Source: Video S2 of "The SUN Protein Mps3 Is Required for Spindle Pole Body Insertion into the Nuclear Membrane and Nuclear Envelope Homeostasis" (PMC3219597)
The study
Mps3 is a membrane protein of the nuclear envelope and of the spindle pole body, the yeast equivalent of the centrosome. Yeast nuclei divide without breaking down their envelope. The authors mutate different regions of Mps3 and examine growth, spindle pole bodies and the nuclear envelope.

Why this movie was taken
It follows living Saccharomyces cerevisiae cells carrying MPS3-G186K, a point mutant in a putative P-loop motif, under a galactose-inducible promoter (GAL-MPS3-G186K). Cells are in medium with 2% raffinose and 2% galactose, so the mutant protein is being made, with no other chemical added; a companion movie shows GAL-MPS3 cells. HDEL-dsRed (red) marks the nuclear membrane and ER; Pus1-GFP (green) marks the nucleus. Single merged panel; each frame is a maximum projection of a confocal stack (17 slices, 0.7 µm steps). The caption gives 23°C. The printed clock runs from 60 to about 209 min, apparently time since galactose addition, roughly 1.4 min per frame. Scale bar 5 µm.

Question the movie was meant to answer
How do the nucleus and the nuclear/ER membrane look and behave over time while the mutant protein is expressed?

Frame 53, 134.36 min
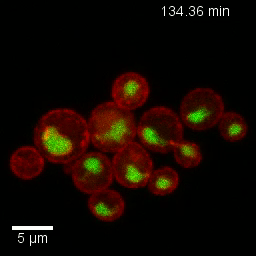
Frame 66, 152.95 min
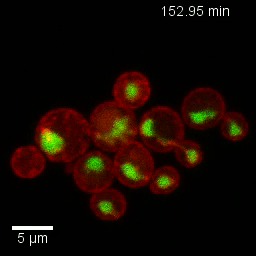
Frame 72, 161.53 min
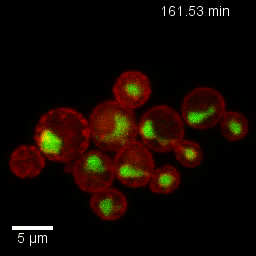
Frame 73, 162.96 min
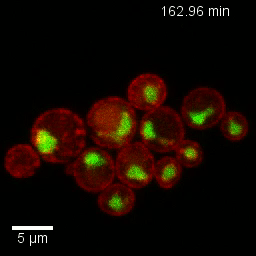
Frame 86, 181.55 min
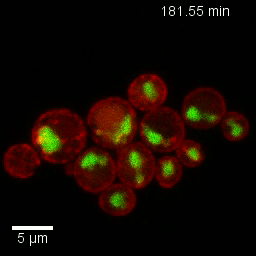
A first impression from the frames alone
Lumen marker gathers at one dominant site per nucleus instead of around the whole rim. The large cell forms a cap from about 125 min; the central cell and the bud nucleus form lasting patches later, mainly after about 175-190 min. The one-sidedness is not explained by uniform insertion of Mps3 mutant protein. A privileged site such as the spindle pole body, nucleolar envelope or an ER contact could nucleate membrane growth. HDEL-dsRed reports lumen, so a patch could also be swollen lumen, folded ER or clumped reporter; extra bilayers are an inference.

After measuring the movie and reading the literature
Nuclear membrane marker piles up on one side
In 2 of 11 nuclei of yeast making a mutant nuclear-membrane protein, the marker that fills the nuclear envelope and ER grew into a lasting bright patch on one side; this fits the uneven extra membrane layers the authors had already seen by electron microscopy, and nothing here shows a special starting site.

What cannot be settled comes first. No marker of extra membrane, spindle pole body or nucleolus is in these movies, so neither the nature of the patches nor a privileged starting site can be tested. There is one GAL-MPS3 control movie, and late nuclei there are not significantly less one-sided: 3 of 11 mutant against 1 of 14 control nuclei score above 1.6, and the medians are equal.

What is seen is narrower than the first reader wrote. Two of 11 nuclei gain a lasting bright patch of HDEL-dsRed. In the large cell, peak over median rises from about 1.5 to 2.5; in the central cell from 1.2-1.4 to 2.0, starting near 174 min. The patches are not green bleed-through and barely saturated. The bud is mixed with neck and neighbouring signal and is not confirmed.

Several measurements cut against a simple story. The large cell already has a crescent at 60 min; its bright side wanders and is briefly two-poled before settling. The stated 125 min onset is a field-wide intensity step, though the cap was visible before it. Part of the rising ratio is a fading median. Marker appears to be added, not just moved, in the large cell only; the central cell shows no consistent net gain.

In the oleic acid movie, one tracked lobed nucleus becomes a round body, part green and part red, between 175 and 185 min, and the red part then changes side. Terbinafine scores are mixed, and red vacuoles spoil the benzyl alcohol movie.

The best reading, about 55%, is local stacking or folding of nuclear membrane. The source paper found this by electron microscopy: proliferation is 'not uniform', with single and multiple bilayers in one nucleus, and one-sided stacks are pictured. That our patches are those stacks is inference. Swollen lumen or clustered ER, clumped reporter, and projection or ordinary variation remain open.

A single privileged site is not supported. The authors report expansion of all areas, multiple sites, and spindle pole bodies often in single-bilayer regions. Local envelope growth is also known from Esc1 excess, which can begin near the vacuole contact, and from hyperactive Chm7.

What remains new is a live time course in two nuclei, plus one oleic acid nucleus hinting that lumen build-up can proceed while the outline becomes rounder. More cells, a second marker and correlated tomography would be needed.

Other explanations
1. Swollen lumen or an ER cluster beside the nucleus: about 17%. FOR: HDEL-dsRed reports lumen; the large cell also gains bright cortical spots; the oleic acid body is solid, not a rim. AGAINST: authors saw no excess membrane on other organelles including ER.
2. Clumped dsRed reporter: about 10%. FOR: aggregation-prone reporter (established knowledge). AGAINST: same reporter in the control gives no score above 1.7, but this is one movie and p about 0.07. Not separable here.
3. Projection, focus, cortical overlap or ordinary cell-to-cell variation: about 13%; the likeliest reading of the bud. FOR: maximum projection, steps at frames 46 and 73, large and central patches lie off-centre towards the cell edge, weak difference from control. AGAINST: large-cell peak is over twice its cortex, and growth continues across both steps.
4. One privileged nucleation site (SPB, nucleolus, vacuole contact): about 5%. FOR: late patches stable for 30-60 min. AGAINST: SPBs often sit in single-bilayer regions and all areas expand; large-cell maximum moves and is briefly two-poled; the oleic acid body changes side. No site marker, so untested directly.

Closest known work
Nearest: PMC3219597 (source, opened by passages). Same mutant, non-uniform membrane within a nucleus by EM; left as new is only the live time course in 2 nuclei here plus 1 with oleic acid.
PMC2222239 (opened by passages): excess Esc1p makes local 'escapades' that can start at or near the nucleus-vacuole junction; different protein, cytoplasmic direction, site mapped.
PMC6461442 (opened by passages): Chm7-OPEN foci mark local intranuclear fenestrated cisternae with lumen continuous with the envelope; different trigger, correlated tomography.
PMC7058695 (review, opened by passages): repeats G186K expansion; no asymmetry in the passages read.
PMC1415286 (Campbell 2006): tried, not available.
PMC12654915 (search summary only, not opened): S. pombe perinuclear ER expansion with pore clustering in one region under hydroxyurea.

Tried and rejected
Onset at 125 min: rejected, cap present earlier and frame 46 is an intensity step. 'Instead of the whole rim': rejected for the large cell, whose rim persists. Bud patch: not confirmed. Third high-scoring nucleus ('low'): not supported by the ring measure. Tracking lost the 'top' cell at the frame 73 jump. Benzyl alcohol scores discarded because of red vacuoles. Ring measure showed the central patch only weakly before frame 95; peak/median measure showed it from frame 81. Field-wide difference from control: not significant. Searches found no matching light-microscope report in Mps3 mutants.

